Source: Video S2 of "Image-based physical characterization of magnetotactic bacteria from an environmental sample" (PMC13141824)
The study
The authors collected sediment and water from the Ogre River, Latvia, extracted bacteria with magnets, and tested automated image-analysis methods for describing the mixed, uncultured population. Magnetotactic bacteria carry chains of magnetic crystals; the sample may also contain non-magnetic bacteria and debris.

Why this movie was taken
It is the velocimetry recording from day 1 after sampling; another was made on day 2. Unstained live suspension in a capillary, single-panel transmitted-light microscopy, 40x objective. In the velocimetry protocol, cells were first gathered at a capillary wall for several minutes with a magnetic field, then the field was reversed and motion recorded. The field is constant, 0.255 mT along the x-axis; its sign in the image is not stated. Blue dots in some frames are an added overlay, probably software detections or tracks; the paper does not explain them. Camera rate was 20 to 100 frames per second, not specified for this movie; no clock or scale bar is visible.

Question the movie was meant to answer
How do the bacteria in this mixed sample move under a static magnetic field, at what speeds and sizes, and do they differ from one another?

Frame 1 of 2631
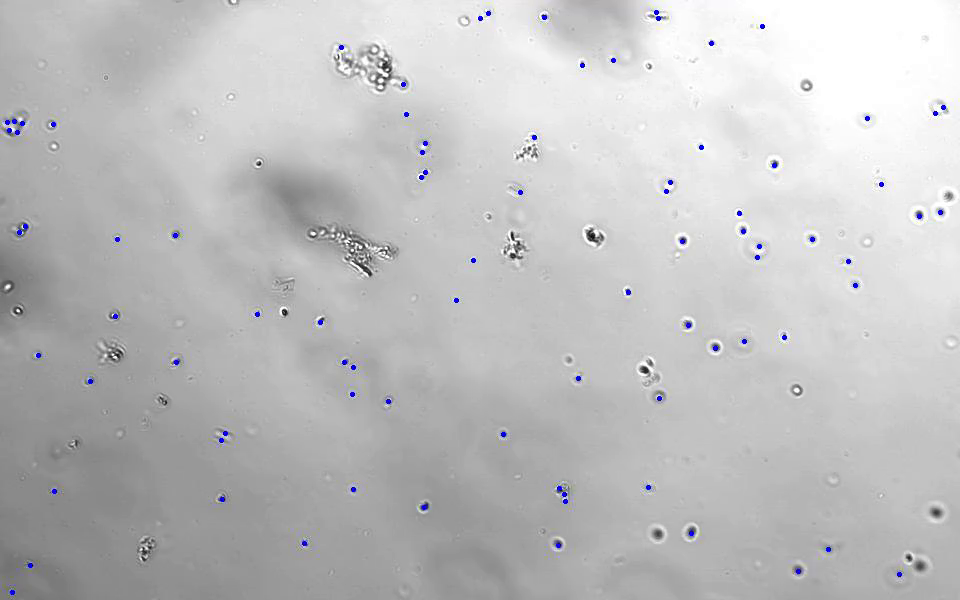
The suspension holds a mixed river-sediment community in which magnetotactic bacteria share the water with probable non-magnetic cells and debris. A magnetotactic cell builds a chain of membrane-bound magnetic crystals, magnetosomes, fixed along its body. The chain works as a compass needle: an external field twists the whole cell into line but, if uniform, does not pull it along, so travel depends on flagella. For moments measured in other magnetotactic bacteria, 0.255 mT should far outweigh thermal reorientation. In sediment, this alignment is thought to simplify the search for low-oxygen layers. Here, motile magnetic cells should run along the field axis, with speed reflecting propulsion and drag, while non-magnetic swimmers should wander and dead cells or grains should jiggle or drift.

At the start, small, compact, roughly round bodies lie scattered singly, with a few close pairs and groups that could be dividing cells, adhering cells or chance neighbours. Larger granular clumps are probably sediment or organic aggregates, perhaps with attached cells. Haloed, blurred bodies lie at other depths, so their apparent size is unreliable. No dense wall accumulation is visible in this field. The overlay marks many bodies, but also points on clumps, so a mark does not establish a magnetic cell. Swimming and polarity cannot be judged yet.

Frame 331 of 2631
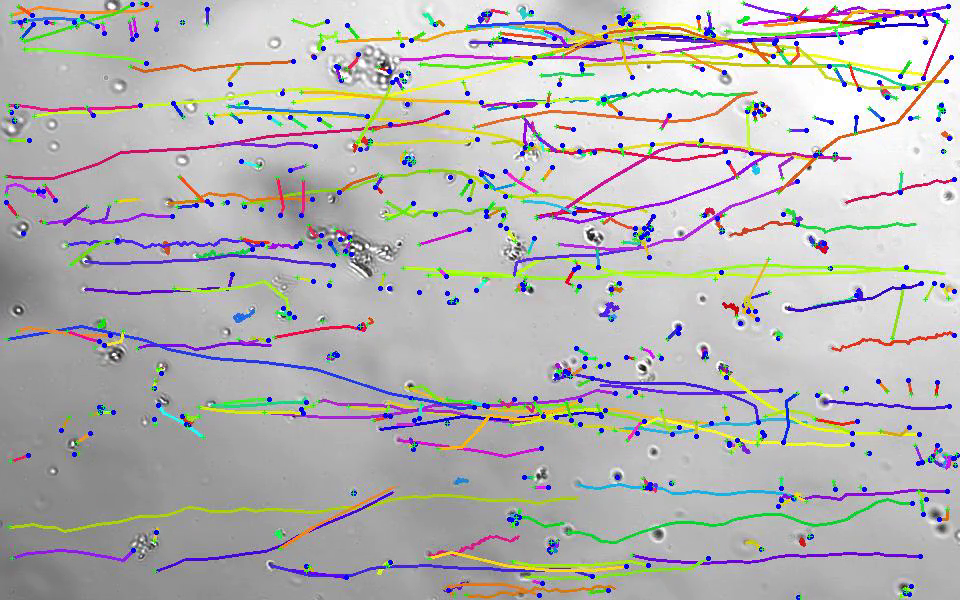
Motile magnetotactic cells stream along the magnetic axis from the outset, each cell leading its track while the dot marks where tracking began. All the axial swimmers I can follow go the same way, as expected for polar swimmers whose magnetosome chains hold them in line while flagella drive them. Sediment clumps stay put and many compact bodies leave only small knotted tracks, so bulk flow is an unlikely cause. These bodies are probably non-motile or stuck cells or grains jiggling thermally.

Alignment is not perfect. One swimmer cuts steeply across the lower lanes. Another veers about 45 degrees off-axis, then runs 10 to 20 degrees off at roughly 1.5% of the field width per frame before levelling, so it kept its thrust. Weak magnetic torque or contact with the glass could explain both. Focus softens between about frames 161 and 236, so the swollen, haloed bodies there say little about cell size.

Traffic is fairly steady until about frame 290, then roughly doubles, possibly as a wave of cells released from the wall arrives. Abrupt crosswise segments there are probably wrong links between neighbouring cells.

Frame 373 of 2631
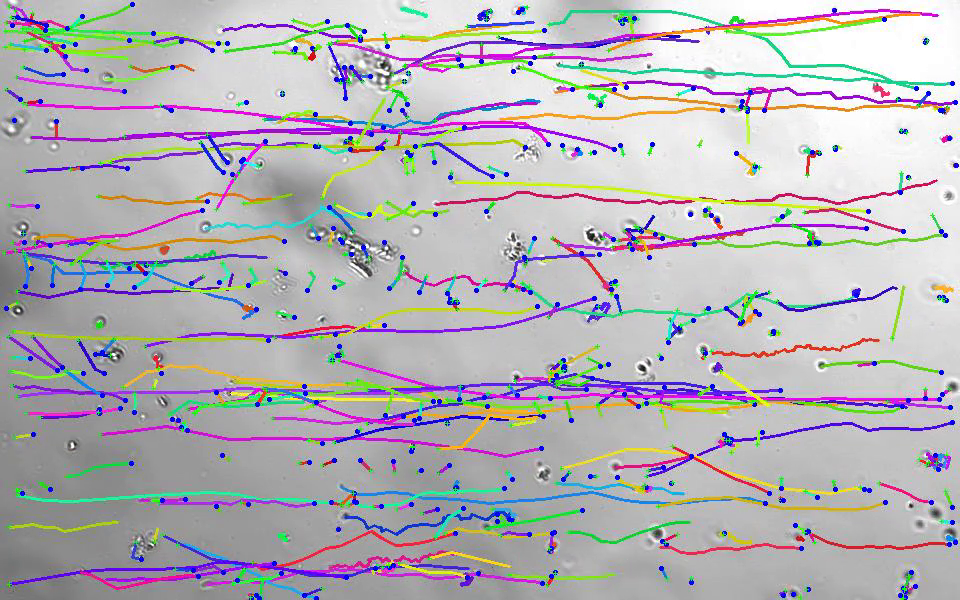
The magnetotactic cells keep swimming persistently in one direction along the field. I see no clear reversals among cells I can follow, which fits polar swimming. However, gathering cells at a wall beforehand would have enriched for one polarity, so this may not represent the whole river population.

Their speeds clearly differ. One fairly straight swimmer covers more than twice the distance of a wobbling neighbour in the same interval, while another jagged swimmer crawls along the axis more slowly still. Differences in flagellar thrust, body size, helical motion or drag near the glass could explain this. Evenly spaced crosswise rungs probably record fast cells mislinked between camera frames, so the tracker may underrepresent the quickest swimmers.

Traffic remains heavy while clumps stay fixed, so arrival has lasted beyond a brief burst.

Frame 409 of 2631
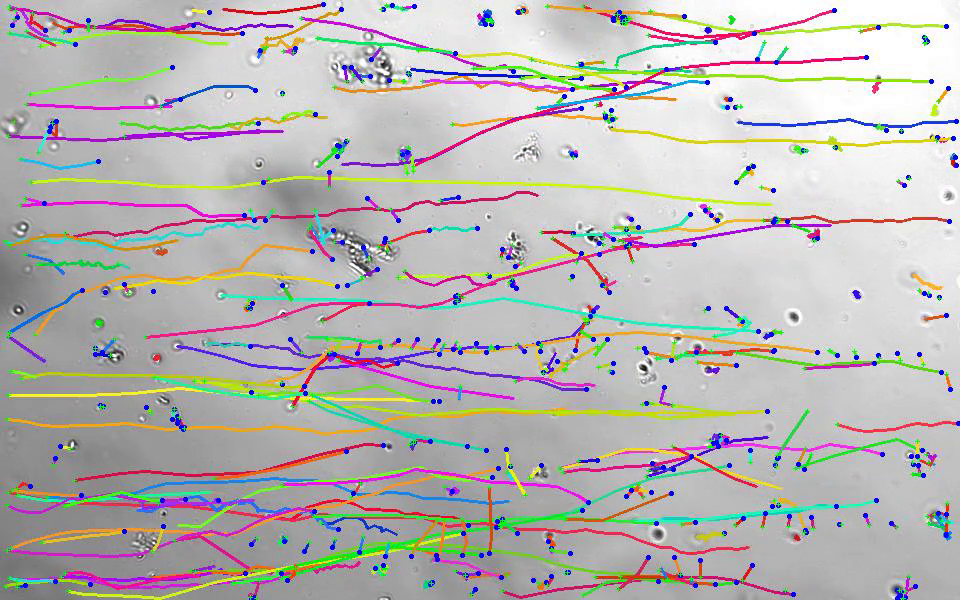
The magnetotactic cells keep swimming the same way along the field with no clear reversal, so new arrivals strengthen the case for polar swimming in this wall-enriched set. Old tracks shorten from the rear, so their density reports recent traffic, which remains heavy but looks somewhat thinner than before.

Differences in speed persist within individual cells. One gently wavering swimmer advances about a third of the field, a jagged neighbour manages roughly half that, and a tightly zigzagging cell much less. Such steady differences suggest built-in variation in thrust, size or body motion. The zigzag may be a helical path seen side-on, which would spend some propulsion off-axis. A round, haloed body also advances steadily, so a compact shape does not mean immotility.

Some trajectories slant away from the axis before levelling, possibly from encounters with surfaces, imperfect alignment or mislinking. Sediment clumps and a small rod-like body stay in place, again arguing against flow.

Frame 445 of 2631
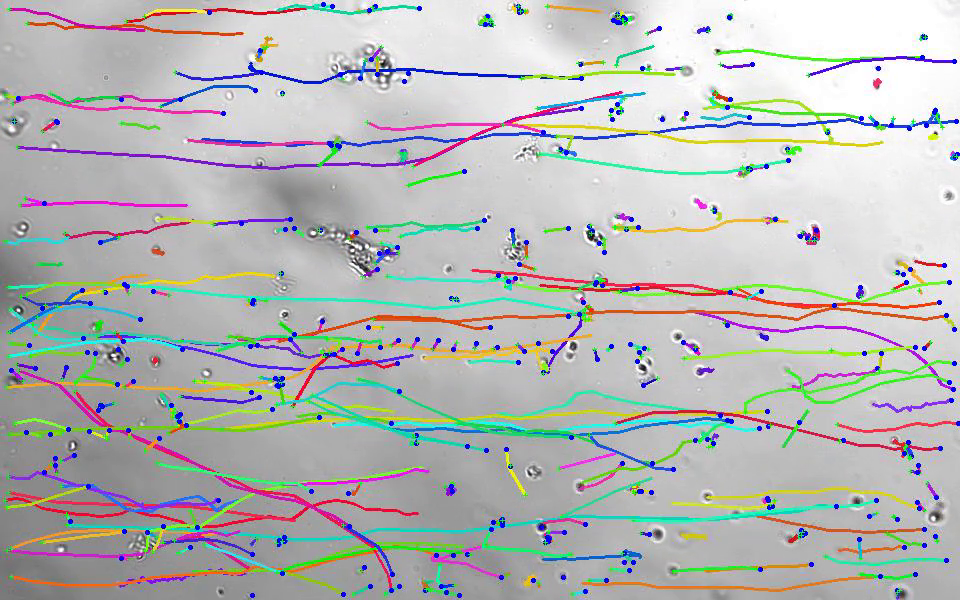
Most magnetotactic cells keep swimming the same way along the field, but one swimmer now breaks the pattern. It enters steeply, crosses the axis-aligned traffic obliquely and advances at a pace broadly comparable to many magnetic cells. Its path steepens again near the end instead of bending into line, so slow magnetic alignment is a poor explanation. It is probably a non-magnetic or weakly magnetic motile cell, though surface steering remains possible. Two close, parallel tracks follow this route, suggesting two cells travelling together or one large body detected twice.

Another cell does turn into line: it enters at a steep angle, then curves onto the axis. That is what magnetic torque acting on a magnetosome chain would produce, though an encounter with the glass could look similar. Nearby meandering paths also progress the usual way, so alignment quality seems to vary between cells. Recent traffic has thinned in places, while clumps stay put and no clear reversal appears.

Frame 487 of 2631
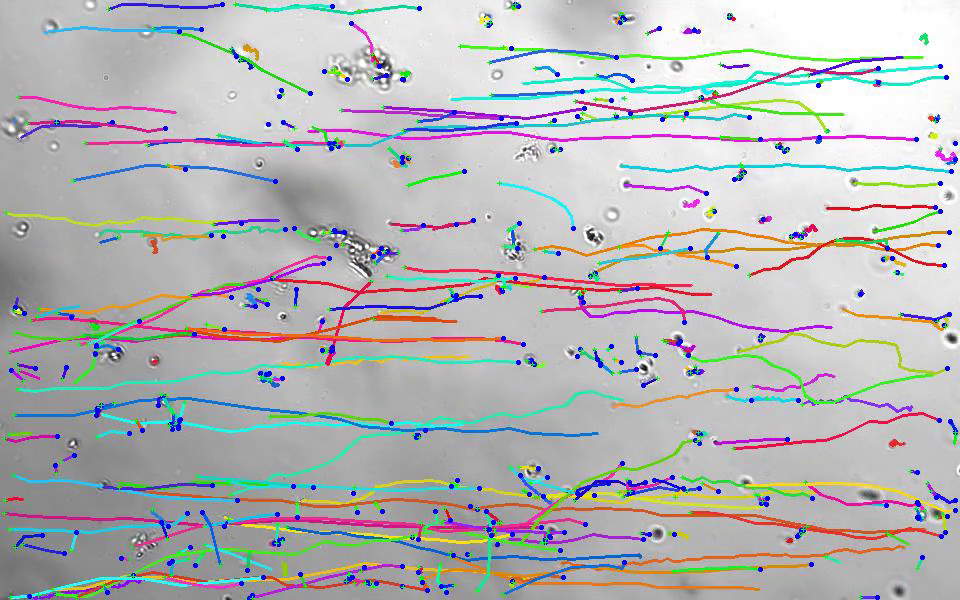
Magnetotactic traffic continues in the same direction with no clear reversal, while a second oblique swimmer crosses it. The cell appears near the central sediment clump and drifts sideways the opposite way from the earlier oblique swimmer, which argues against a shared cross-current. Unlike that swimmer, it flattens somewhat toward the axis as it leaves, so weak magnetic alignment or steering by the glass both remain possible. Both oblique swimmers leave doubled tracks, making one large or dividing cell detected twice more likely than two companions.

Another cell starts almost crosswise and curves onto the axis before its track is lost, a further example of what torque on a magnetosome chain could produce.

The speed range is wide. A haloed round body apparently covers about a fifth of the field in a sixth of this interval, whereas a meandering swimmer advances only about a tenth throughout. Differences in thrust, drag or lost off-axis motion probably contribute.

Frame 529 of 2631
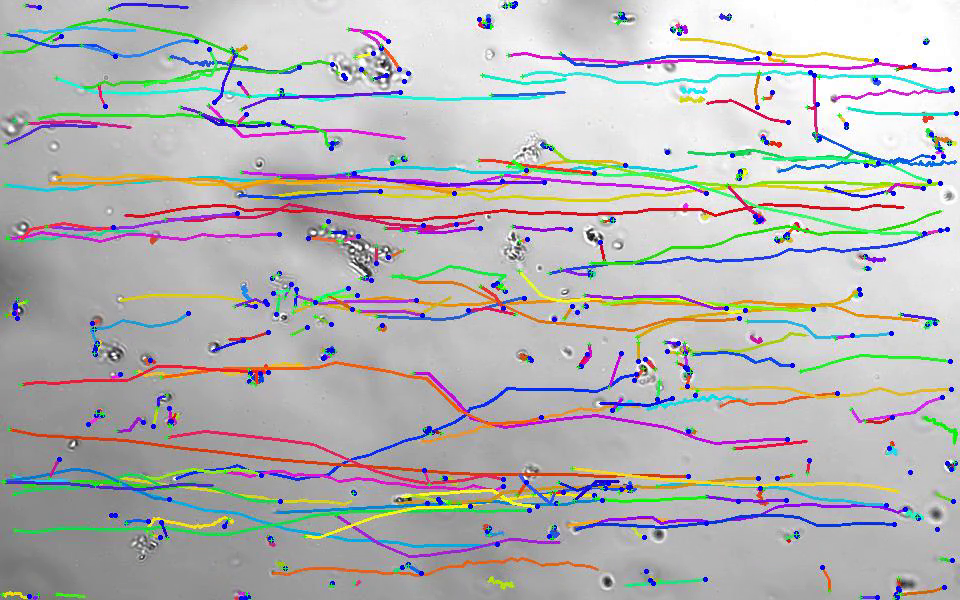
The magnetotactic traffic still runs one way, with no clear reversal, but now a compact string of several joined bodies travels with it. It comes into focus as a lumpy, elongated body about twice the length of a typical single cell and advances almost straight along the axis at a steady 1.1% of the field width per frame, an ordinary single-cell pace. Drift would not carry it so fast past fixed clumps, so it is probably self-propelled: perhaps dividing cells still joined, a small aggregate hauled by magnetic members, or a multicellular magnetotactic form. The tracker splits it into knotted detections.

Two single swimmers make large sideways excursions. One enters along the axis, cuts steeply across it, then levels out, holding roughly the same axial pace throughout. Recovery fits magnetic torque on a magnetosome chain after a disturbance, perhaps a collision or contact with glass, and the steady pace means thrust was unaffected. The other leaves the neighbourhood of a clump and crosses the first cell's path with the opposite lateral drift, which argues against flow; its later course is uncertain.

Recent traffic thins in the lower part of the field.

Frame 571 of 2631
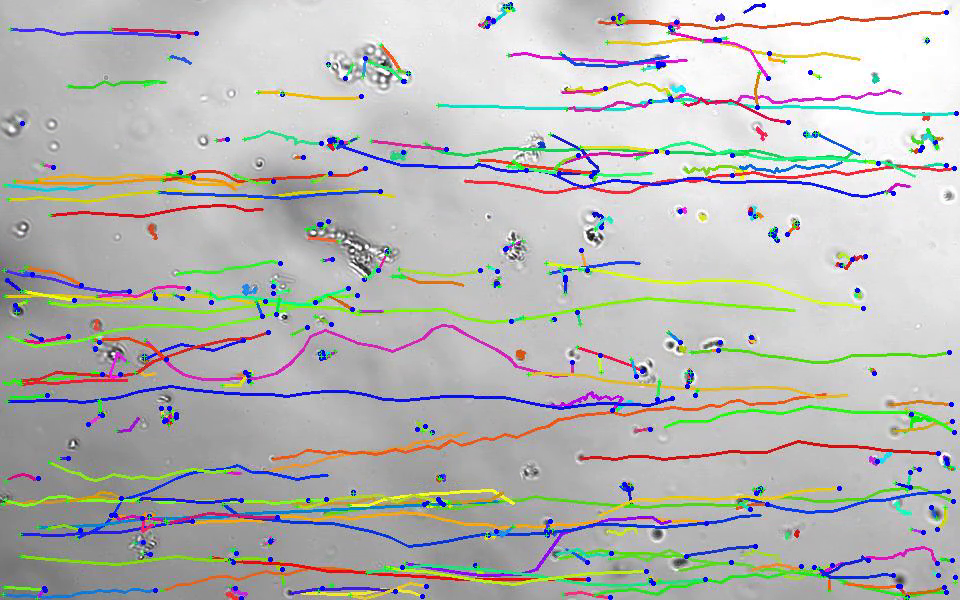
The magnetotactic cells still run one way, with no clear reversal, and one swimmer now shows that axial progress can survive a strongly winding path. It swings back and forth across the axis in several broad, smooth bends, far wider than its body, yet keeps advancing with the traffic at about 1.4% of the field width per frame. A nearly straight neighbour gains about 2.0% per frame. The bends lengthen the winding cell's path by only about a seventh, so they explain only part of the difference; its swimming speed is probably a little lower too.

The repeated return toward the axis fits a magnetosome chain opposing sideways deviations. The bends are uneven, so a simple regular helix seems unlikely; uneven flagellar thrust, weak magnetic torque or contact with the glass could produce them.

A longer, constricted body, about twice the usual length, also travels with the traffic at nearly 0.9% per frame, then slows beside a stationary group. It may be a dividing cell or joined pair. Fresh tracks refill the lower region while the upper region thins on the downstream side, so the earlier local thinning was probably patchy arrival of cells. Clumps remain fixed.

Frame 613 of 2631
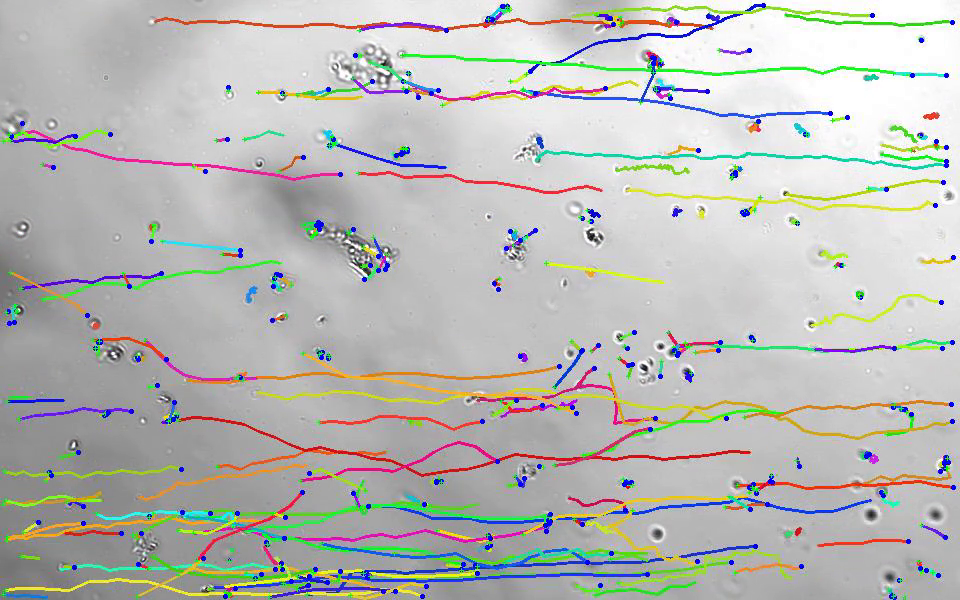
The magnetotactic cells keep swimming the same way along the field, and two of them pass stationary bodies without being caught. One gently curving swimmer reaches a small immobile cluster, where its track ends; a new track soon starts just beyond and runs on at a similar pace. The cell has probably passed the obstacle with its thrust and alignment intact and been relabelled. The winding swimmer rises to the edge of the sediment clump, skirts it briefly along the axis, then continues obliquely, as three successive track pieces follow on at an unbroken pace. It was probably deflected by the clump or the glass rather than trapped, though it regains no axial course while visible.

Another clearly oblique swimmer cuts through the dense lower traffic and shows no levelling before leaving the field. Weak magnetic torque or surface guidance could explain this.

One nearly straight cell advances almost half the field at a steady rate, while a tight zigzagger gains less than a tenth. The central zone has thinned, but arrivals continue elsewhere, consistent with patchy traffic.

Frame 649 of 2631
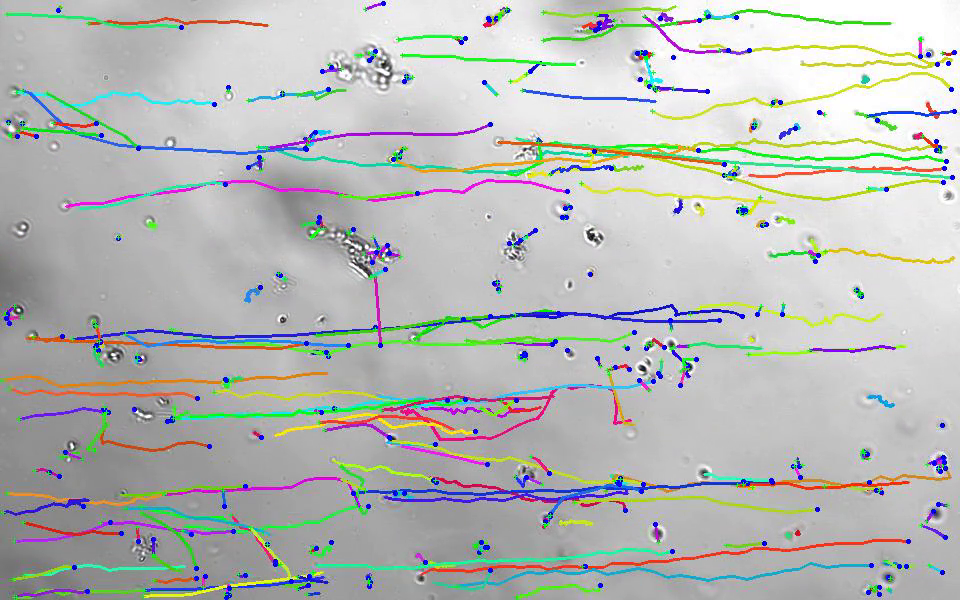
The magnetotactic cells keep swimming one way along the field, and three neighbours now give a clean comparison of speed. A haloed, somewhat elongated swimmer in one lane moves slowest. Another haloed cell in an adjacent lane covers about twice its distance per unit time. A third swimmer, on nearly the same path as the second, goes roughly three times as fast as the first and draws level with the second near the exit. All three hold steady rates on nearly straight, axial paths, so misalignment explains little of the difference. Flagellar thrust, body drag or swimming close to the glass probably does, which supports built-in variation.

One fast, aligned cell swerves steeply off-axis at the end; collision or a change in thrust could cause this, though a mislink is possible. The abrupt crosswise jump from a swimming lane to the fixed clump is almost certainly mislinking.

Traffic refills the centre while the dense lower traffic thins, again consistent with patchy arrival.

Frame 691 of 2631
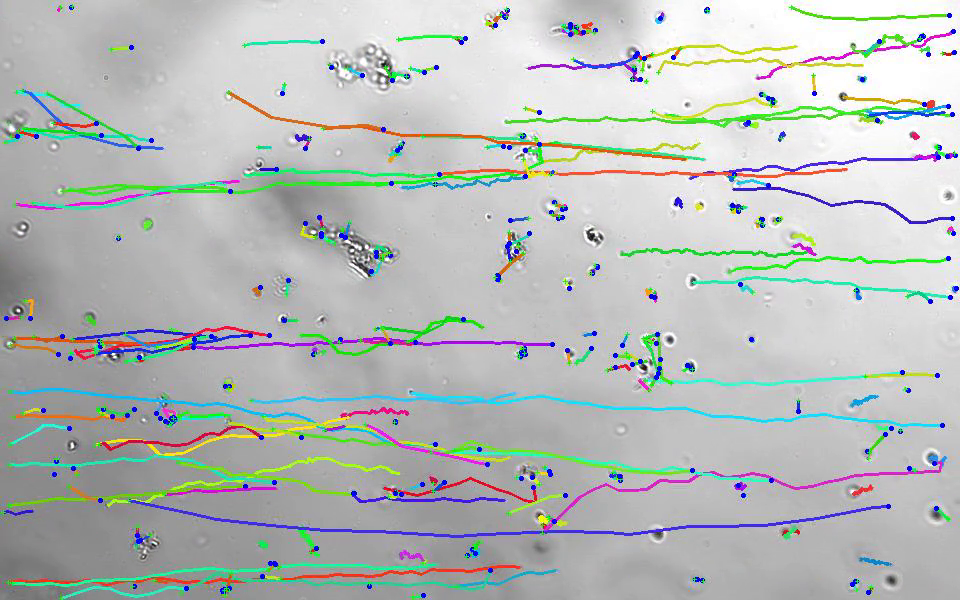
The magnetotactic cells still run one way along the field, and two long-range swimmers are among the quicker ones, though neither outpaces the quickest of the three neighbours just seen. One crosses roughly three quarters of the field at about 1.8% of its width per frame; another keeps up about 1.4%. The faster follows a broad, shallow arc yet stays near the axis, as a cell would if magnetosome torque kept correcting a weak sideways steering. A haloed round body in the neighbouring lane also advances quickly, so compact cells can be strong swimmers, as known from cultured magnetotactic cocci, which can exceed 500 µm per second (PMC7010408).

Another aligned cell swerves steeply off-axis, in the same lane and to the same side as the one noted before, while nearby cells stay straight. This repetition weakens a chance change in thrust and makes a local surface or obstacle more likely.

A further swimmer bends toward a small stationary body and its track stops there, where an earlier track had ended. Brief capture is possible, but repeated mislinking would look the same.

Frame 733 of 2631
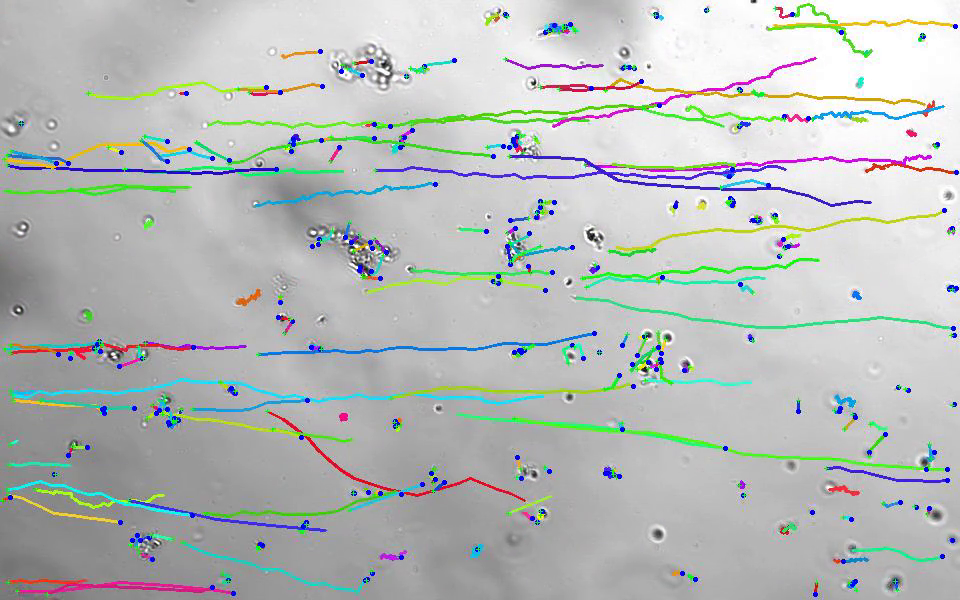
The magnetotactic cells keep swimming one way along the field with no clear reversal, and one new arrival is among the quicker cells. It covers about half the field in just over half this interval, a steady 2.0% of the field width per frame, on a nearly straight, slightly slanted path. Such directness suggests strong flagellar thrust with little motion lost off-axis. Its track is partly doubled, so one large or dividing cell detected twice is possible.

Another swimmer, followed from near a small stationary body, does the opposite. It starts roughly axial, then veers to about 40 degrees off-axis and shows no recovery before its track stops, yet its pace hardly falls. Propulsion was therefore apparently intact while alignment failed, as with a weak magnetosome chain or steering by the glass. A tiny body meanwhile creeps only a short way, perhaps by adhesion-limited motion or Brownian jiggle.

Lower traffic thins again while upper lanes stay busy, continuing the patchy arrival; clumps remain fixed.

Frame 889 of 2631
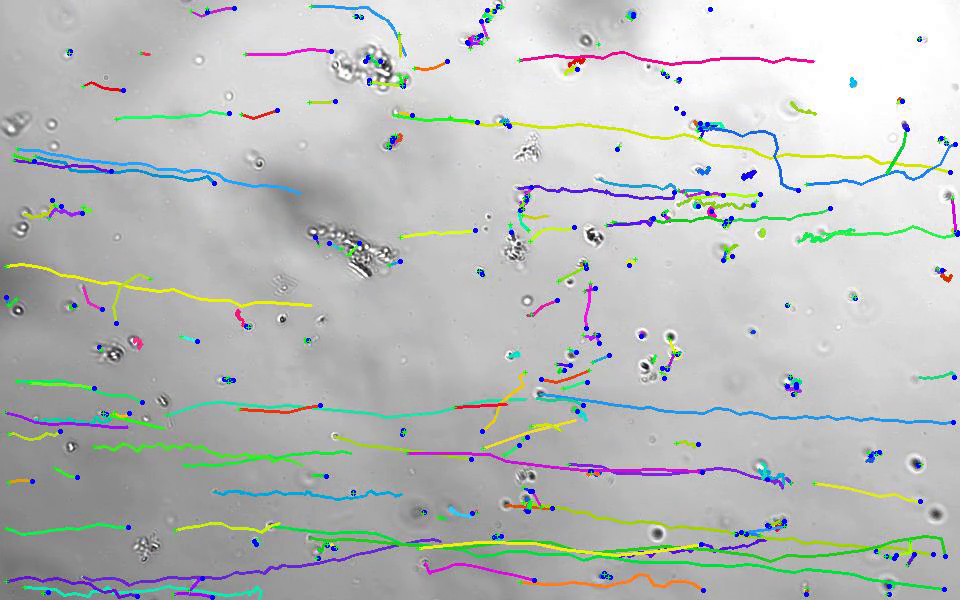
Most magnetotactic cells still swim one way along the field, but one swimmer now makes a complete loop. It appears beside the lower traffic, cuts steeply across the lanes at 0.8 to 1.0% of the field width per frame, an ordinary pace here, then curves smoothly through a full circle before its track ends. During the loop it must briefly point against the traffic and turn through all headings, so steering other than magnetic torque won for a while. It may be non-magnetic or weakly magnetic, since body and flagella counter-rotating near glass make many bacteria circle. A magnetic cell is also possible: in microtraps, wall contact turned magnetotactic cells against a 0.5 mT field (PMC9365388). The even curve makes mislinking unlikely within the loop, though a sharp corner where several tracks meet leaves its earlier axial stretch doubtful. It is a turn, not a polar reversal.

By contrast, another cell leaves the upper sediment clump steeply and bends smoothly onto the axis, consistent with magnetic torque restoring alignment after an encounter.

Traffic thins midway, then becomes dense in the lower lanes, while clumps stay fixed. Patchy arrival therefore continues, though below the earlier peak.

